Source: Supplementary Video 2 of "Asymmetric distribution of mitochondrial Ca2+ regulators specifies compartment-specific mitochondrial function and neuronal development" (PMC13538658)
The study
The authors compare how mitochondria in axons and dendrites of cultured mouse cortical pyramidal neurons take up and release calcium, and test which calcium stores and proteins are involved.

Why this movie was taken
It belongs to the test of calcium uptake in axonal mitochondria with and without cyclopiazonic acid (CPA, 30 µM), which blocks the SERCA pump that refills the ER calcium store. Neurons (15–21 days in vitro) express the matrix calcium sensor mito-jGCaMP8m (brighter when calcium rises), shown in pseudocolour, apparently from blue (low) to red (high). Top: untreated axon; bottom: axon with CPA. Right: fluorescence intensity against time for each, 0–30 s axis; vertical scales differ. Labels mark the first and second stimulation, each 10 pulses at 10 Hz, about 7 min apart; the gap is not shown. Low-dose TTX suppresses spontaneous activity. Methods give 0.5 s between images. Scale bar probably 5 µm, as in the matching figure.

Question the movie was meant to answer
How does calcium in axonal mitochondria respond to each of the two stimulations, and does CPA make any difference?

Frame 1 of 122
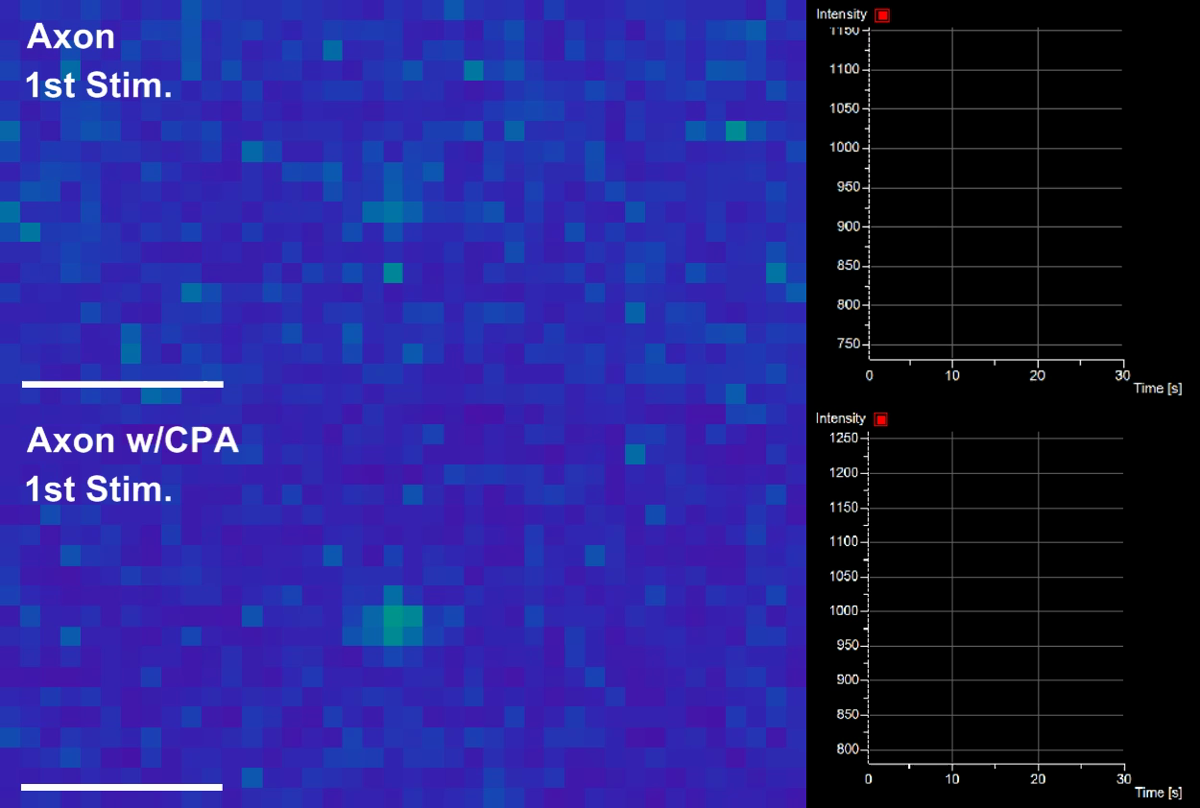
Each field holds a short stretch of cortical axon, where mito-jGCaMP8m reports free calcium only inside the mitochondrial matrix. Axonal mitochondria are typically short and widely spaced, so a single small spot near the middle of each field is probably one organelle or a tight cluster; the rest of the axon carries no sensor and stays invisible.

In neurons generally, action potentials open voltage-gated calcium channels, and calcium enters the matrix through the mitochondrial uniporter, driven by the negative membrane potential, then leaves more slowly through exchangers. The uniporter needs fairly high local calcium, which could come from plasma-membrane channels or from ER release close by. CPA tests the ER's share: with SERCA blocked, the store leaks calcium without being refilled, so any uptake depending on it should weaken, perhaps more at the second train if the first uses up what remains.

Both axons are probably at rest, before the first train, with TTX damping spontaneous firing and the traces still empty. The untreated mitochondrion barely rises above the noise, consistent with low matrix calcium. The CPA-treated one is a clearer spot, but sensor amount, mitochondrial size or focus could explain that, so it does not show that CPA raised resting calcium.

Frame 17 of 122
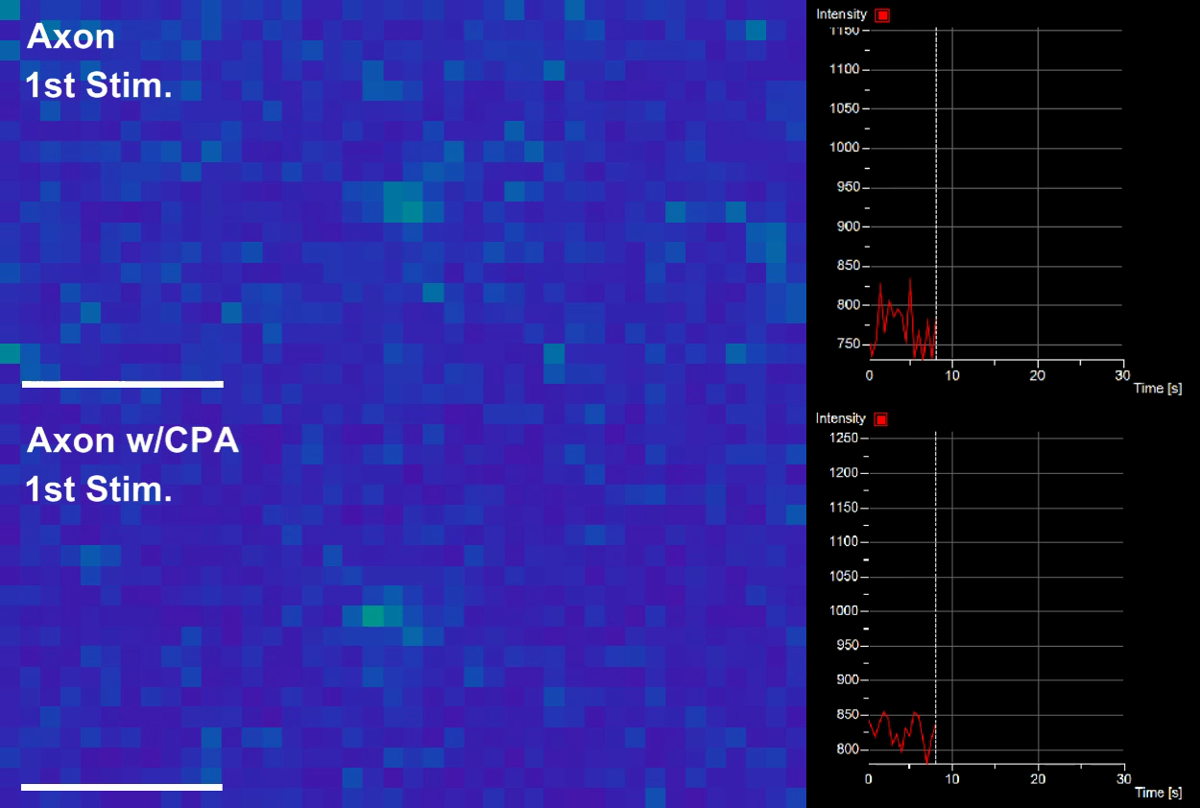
Both mitochondria stay at rest through the first 8 s, with no sustained change in matrix calcium. Mito-jGCaMP8m fluctuates between about 730 and 835 in the untreated axon and between about 780 and 855 with CPA, and every peak reverses within a sample or two. The untreated organelle even sinks into the background at times, so these swings are more likely photon noise from a dim sensor than brief calcium uptake.

A flat baseline suggests that uniporter entry and exchanger exit are both slow or balanced, as expected when TTX suppresses firing and calcium near the mitochondrion stays low. The CPA-treated organelle shows no progressive rise either, so any ER leak is not visibly loading it during this window, although small changes would be lost in the noise. Both mitochondria also stay in place, as many axonal mitochondria do, so each trace is probably following the same organelle. Nothing yet indicates a response to the train.

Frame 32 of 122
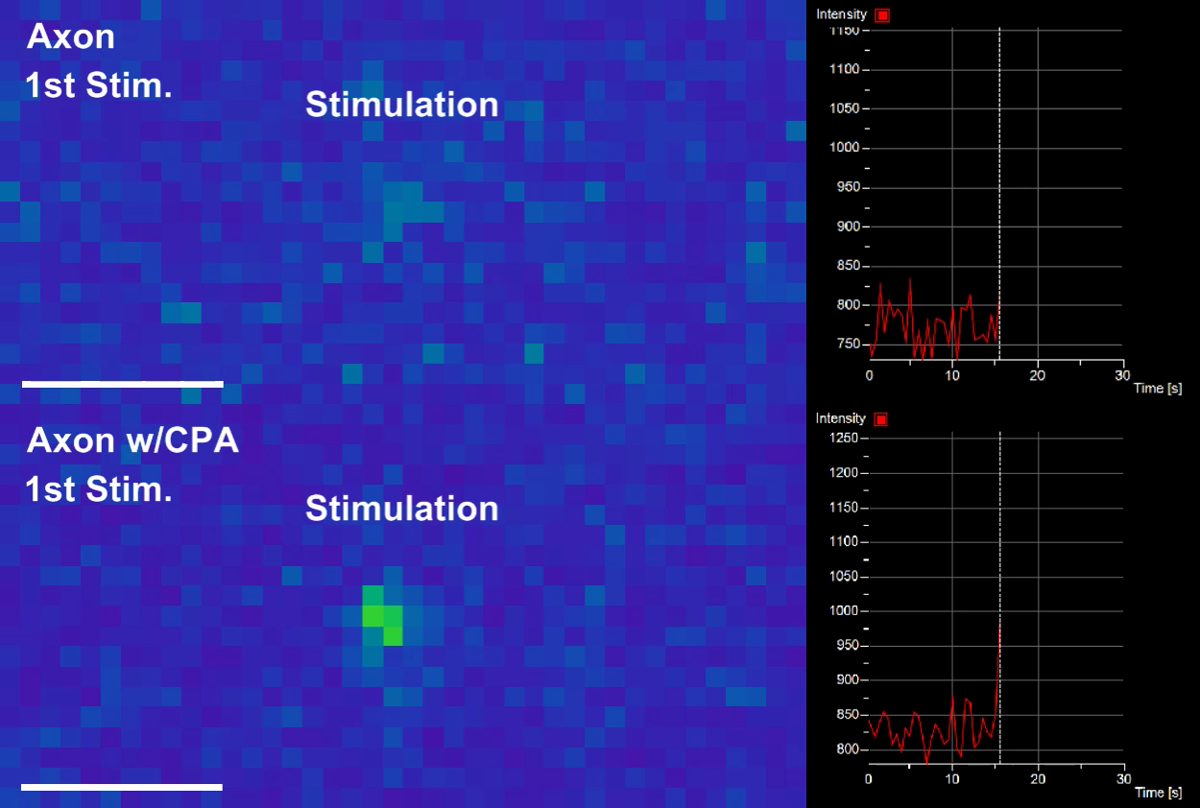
The first train has begun, and the CPA-treated mitochondrion is already taking up calcium. Its mito-jGCaMP8m signal climbs to about 985 within roughly a sample or two, well beyond its resting range of about 780 to 875, and the organelle brightens in place. Such a fast onset fits uniporter entry driven by a steep local calcium rise as spikes open voltage-gated channels. Blocking SERCA therefore has not prevented uptake in this axon. Plasma-membrane entry is probably enough to start it, although calcium still left in the ER could contribute, since the movie does not show how empty the store is.

The untreated mitochondrion has not clearly responded: its reading of about 810 lies within its earlier fluctuations. The 10 pulses span about 1 s, so this frame may catch the train partway through. A slower start or a dimmer sensor could explain the lag, and one early sample cannot show that CPA speeds or enlarges uptake.

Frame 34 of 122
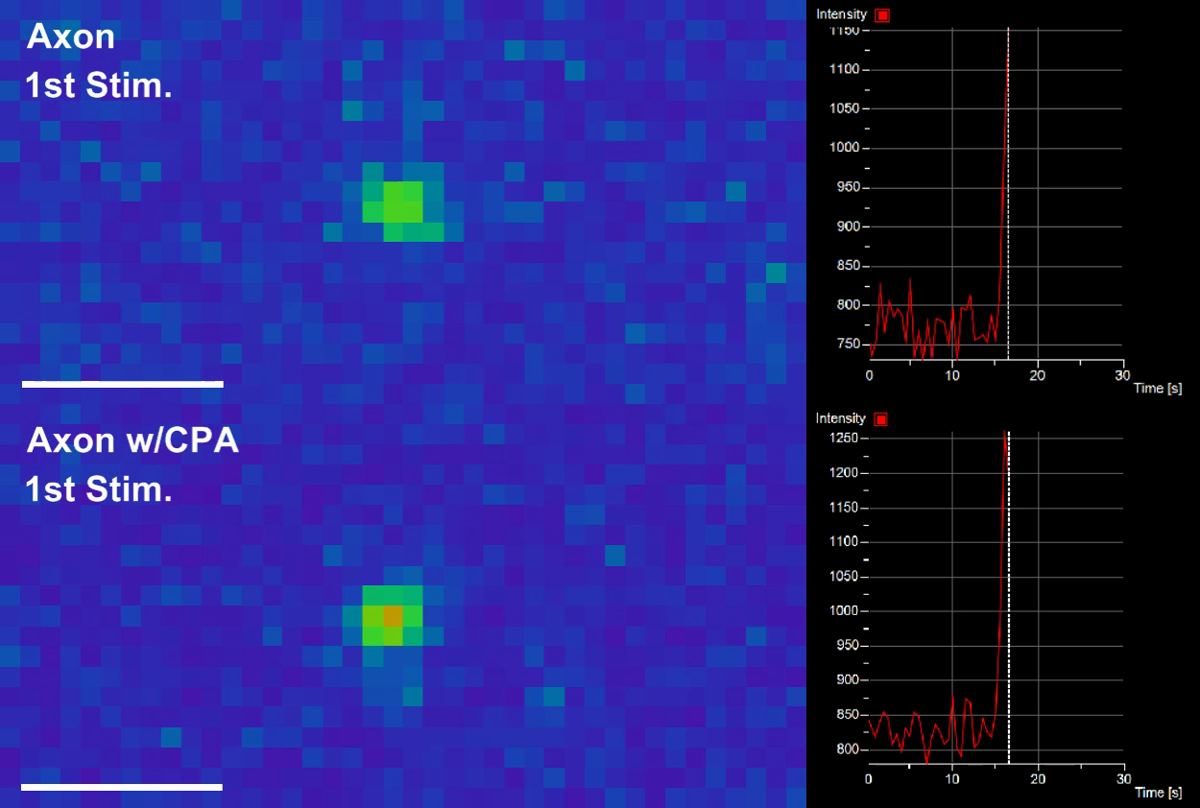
The untreated mitochondrion now takes up calcium too. Its mito-jGCaMP8m signal climbs from about 810 to 1,000 and then to roughly 1,150 within a second, and the organelle emerges from the background. The CPA-treated one reaches about 1,260 half a second earlier, then stops climbing clearly. The earlier lag was therefore only about one sample, which could reflect train timing or a dimmer sensor.

Both rises are about 350–450 units above rest, so in this pair blocking SERCA has not visibly weakened the first response. Calcium entering through plasma-membrane channels probably suffices to drive the uniporter, but an incompletely emptied ER could still contribute. Raw intensities from two different organelles cannot rank the uptake.

The stimulation label has gone, yet both matrices remain bright, as expected if exchangers remove calcium more slowly than the uniporter loads it. Half a second is too short to judge that clearance.

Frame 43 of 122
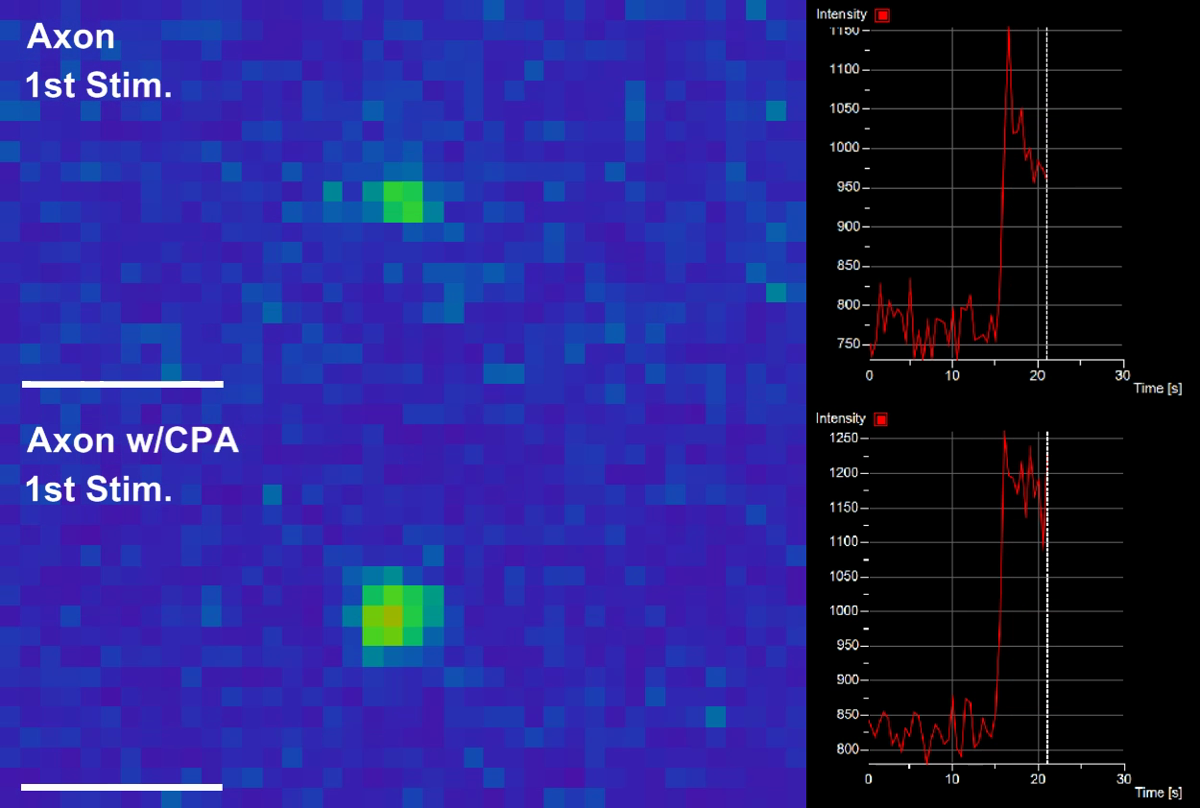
Uptake has ended in the untreated mitochondrion, which now appears to be exporting calcium: its mito-jGCaMP8m signal drops from about 1,150 to 1,020 within half a second, then declines more gradually to about 965. About 4.5 s after the peak, it has lost about half its rise above rest, but the peak is one sample; measured from the level just after it, the loss is nearer a quarter. The sharp first drop may therefore be mostly noise. Loading took about a second, so net clearance is still slower than uptake, probably because the sodium–calcium exchanger NCLX moves calcium more slowly than the uniporter. In other work, matrix efflux runs 10–100 times slower than influx and is mediated by NCLX (PMC8172942).

The CPA-treated mitochondrion holds most of its load, fluctuating between about 1,095 and 1,240 against a rest near 825. With SERCA blocked, the ER cannot take up cytosolic calcium, which could stay high and keep the uniporter working against export. A high-affinity sensor near saturation could also hide early clearance, and two organelles may simply differ. CPA has thus not visibly weakened the first uptake here, but a slower recovery is only a hint.

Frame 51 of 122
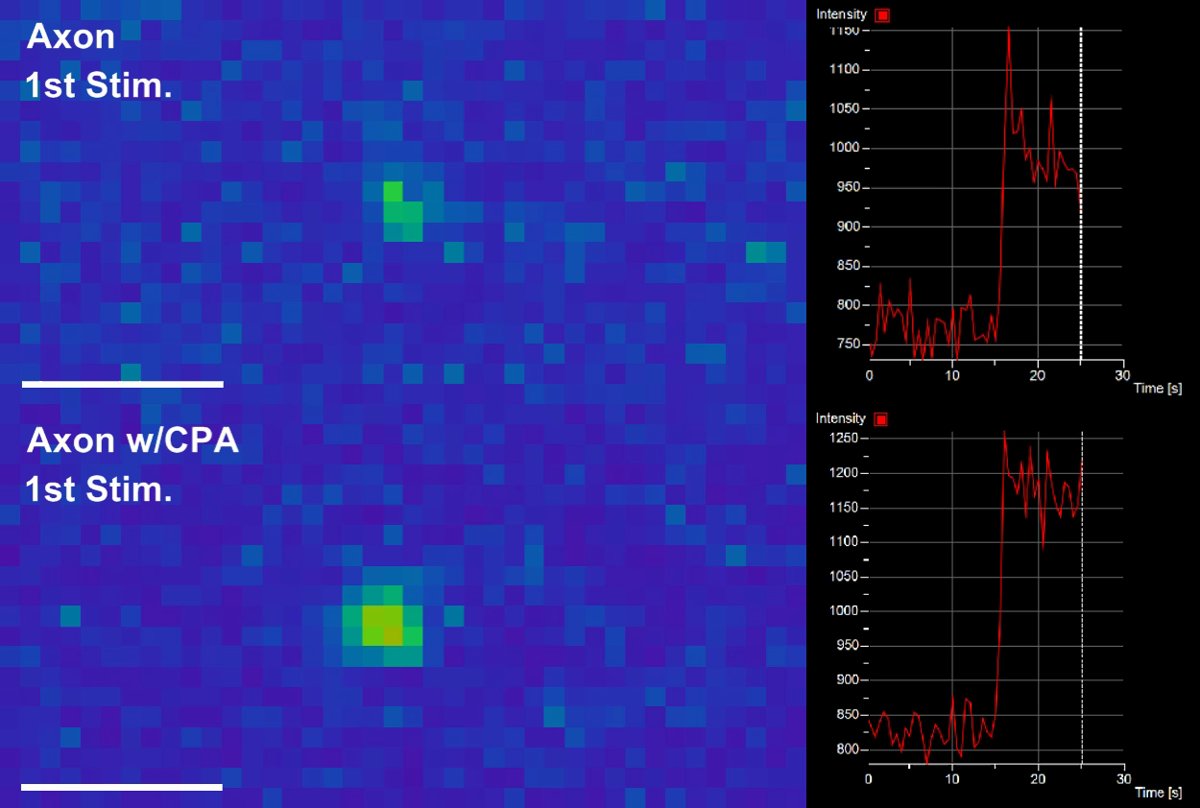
Matrix calcium now changes little in either axon, and both mitochondria still hold much of their load about 9 s after the train. In the untreated organelle, mito-jGCaMP8m hovers near 970, roughly half its peak rise above rest. One reading near 920 may mark further export, but it is a single sample. Slow NCLX export probably dominates here, and calcium released from matrix phosphate buffers could prop up the free level.

This mitochondrion also jumps to about 1,065 for one sample without a stimulation and falls straight back. Noise can therefore add about 100 units, so the sharp early drop from 1,150 may overstate fast clearance.

The CPA-treated mitochondrion keeps about four-fifths of its rise, fluctuating between 1,135 and 1,235. The difference in retention persists, but sensor saturation or variation between organelles still rivals a SERCA effect. In other work, such lingering matrix calcium stimulates dehydrogenases, helping ATP supply outlast the spikes.

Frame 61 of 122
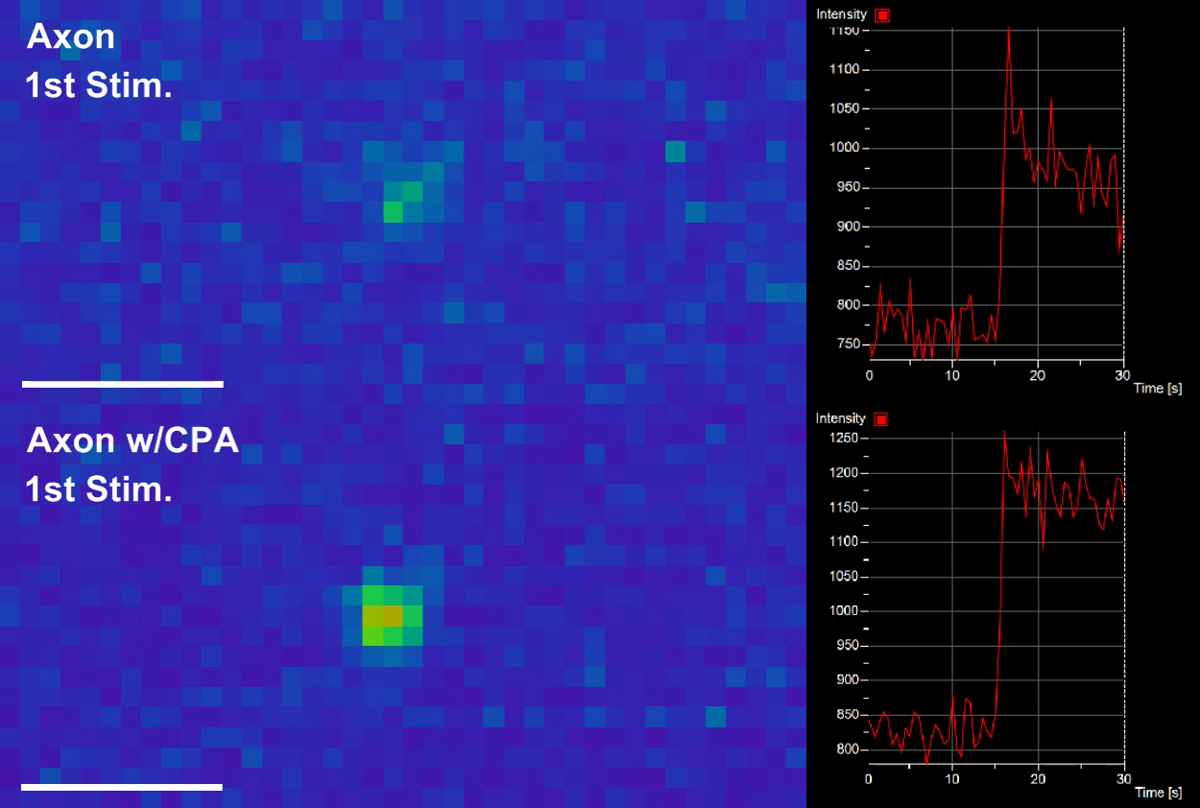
Both mitochondria end the first recording still loaded with calcium, about 14 s after the train, so export takes far longer than the roughly one second of uptake. The untreated organelle mostly fluctuates between 920 and 1,005, still about half its rise above rest. Its dip to near 920 at 25 s reversed at once, so that reading was noise rather than further export. The final drop to about 870 is the lowest since the train, but too brief to establish faster clearance.

The CPA-treated mitochondrion varies between about 1,120 and 1,220, keeping roughly three-quarters of its rise. Any decline is slight, so blocking SERCA has not made this matrix lose calcium faster; sensor saturation could still hide some export.

The coming 7-minute gap should allow slow exchangers to finish clearing the matrix, and the next baseline will test that. With SERCA blocked, calcium lost from the ER could not be replaced, so the second train probes store dependence more strongly.

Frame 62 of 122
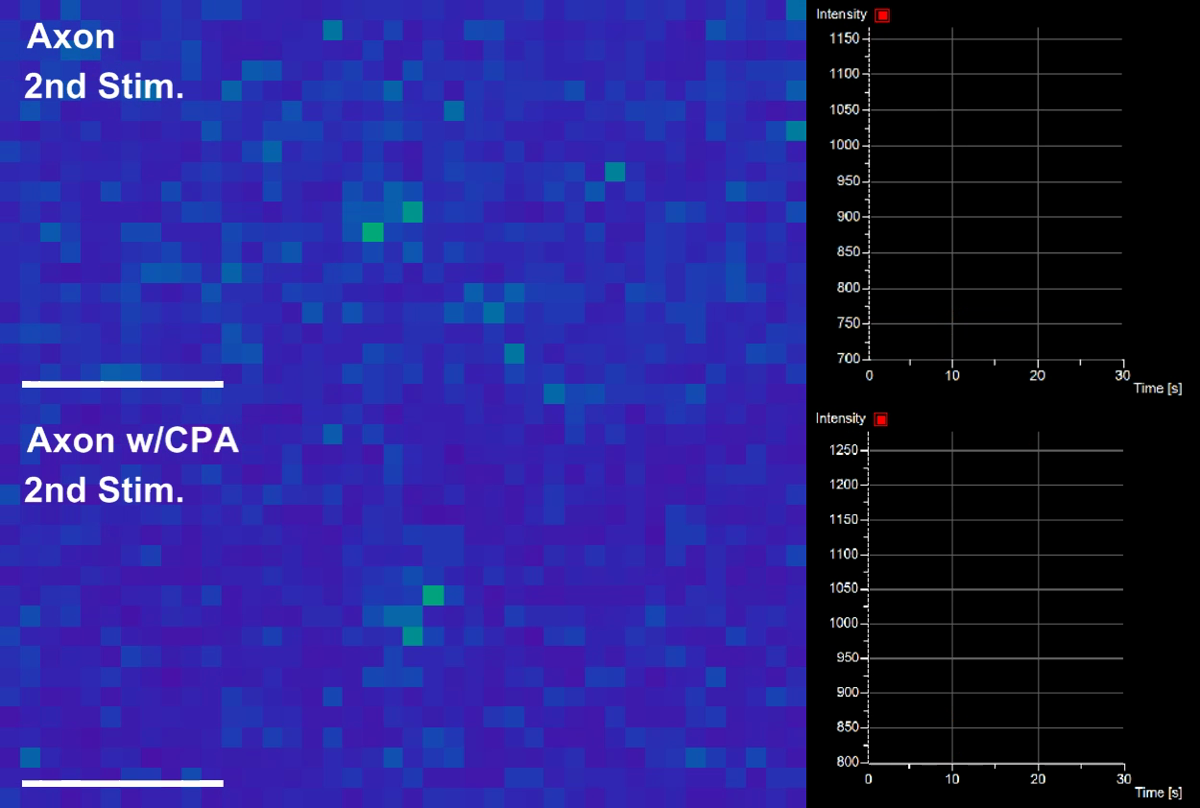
Both mitochondria have apparently cleared most of their calcium load during the unseen 7-minute gap and enter the second recording near rest. The CPA-treated organelle shows this best: its bright mito-jGCaMP8m spot has shrunk to a few faint pixels, while the untreated one is again barely above the noise. Its slow recovery after the first train was therefore a delay rather than permanent trapping, and export does not need a working SERCA. Calcium leaving the matrix, probably through NCLX, could be removed from this axon by plasma-membrane pumps and sodium–calcium exchange instead of refilling the ER.

The gap hides when clearance finished, and this is one noisy image with empty traces; bleaching or a focus change could also dim the spots. If the coming baseline matches the first, the second train will start from similarly low matrix calcium, with the CPA-treated ER probably more depleted than before.

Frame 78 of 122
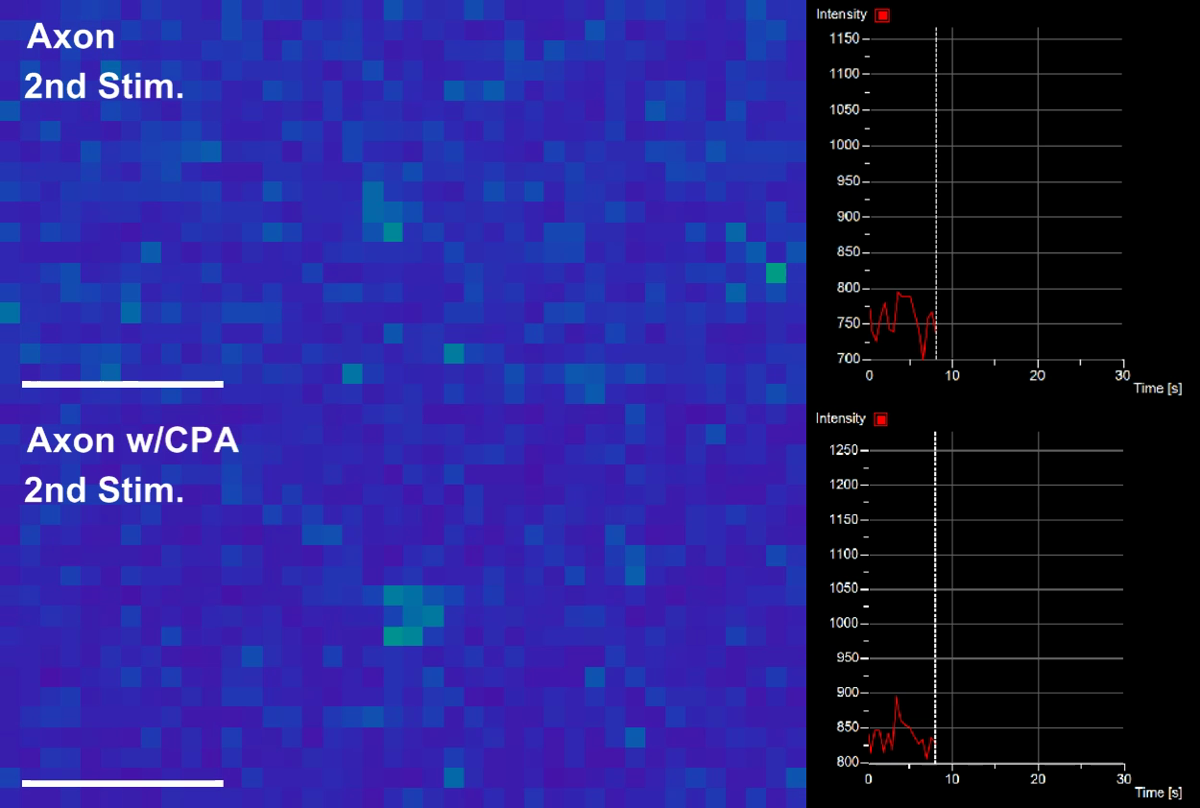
Both mitochondria rest at low matrix calcium through the first 8 s of the second recording, which supports the earlier reading that they had unloaded during the gap. Mito-jGCaMP8m in the CPA-treated organelle stays mostly between 805 and 860, close to its first baseline and far below the roughly 1,150 it held when that recording ended. The untreated one fluctuates between about 700 and 795, perhaps slightly lower than before through bleaching or focus.

The CPA-treated mitochondrion reaches about 895 for one sample near 3.5 s and drifts back over a few seconds. A small spontaneous uptake is possible, but the peak barely exceeds the resting noise, so it cannot be called one.

With SERCA blocked for longer, this matrix still shows no accumulating calcium, so export and plasma-membrane clearance probably keep pace with any ER leak. The sensor does not report ER content. The second train will therefore meet two mitochondria with room to load, and a weaker response could not easily be blamed on leftover matrix calcium.

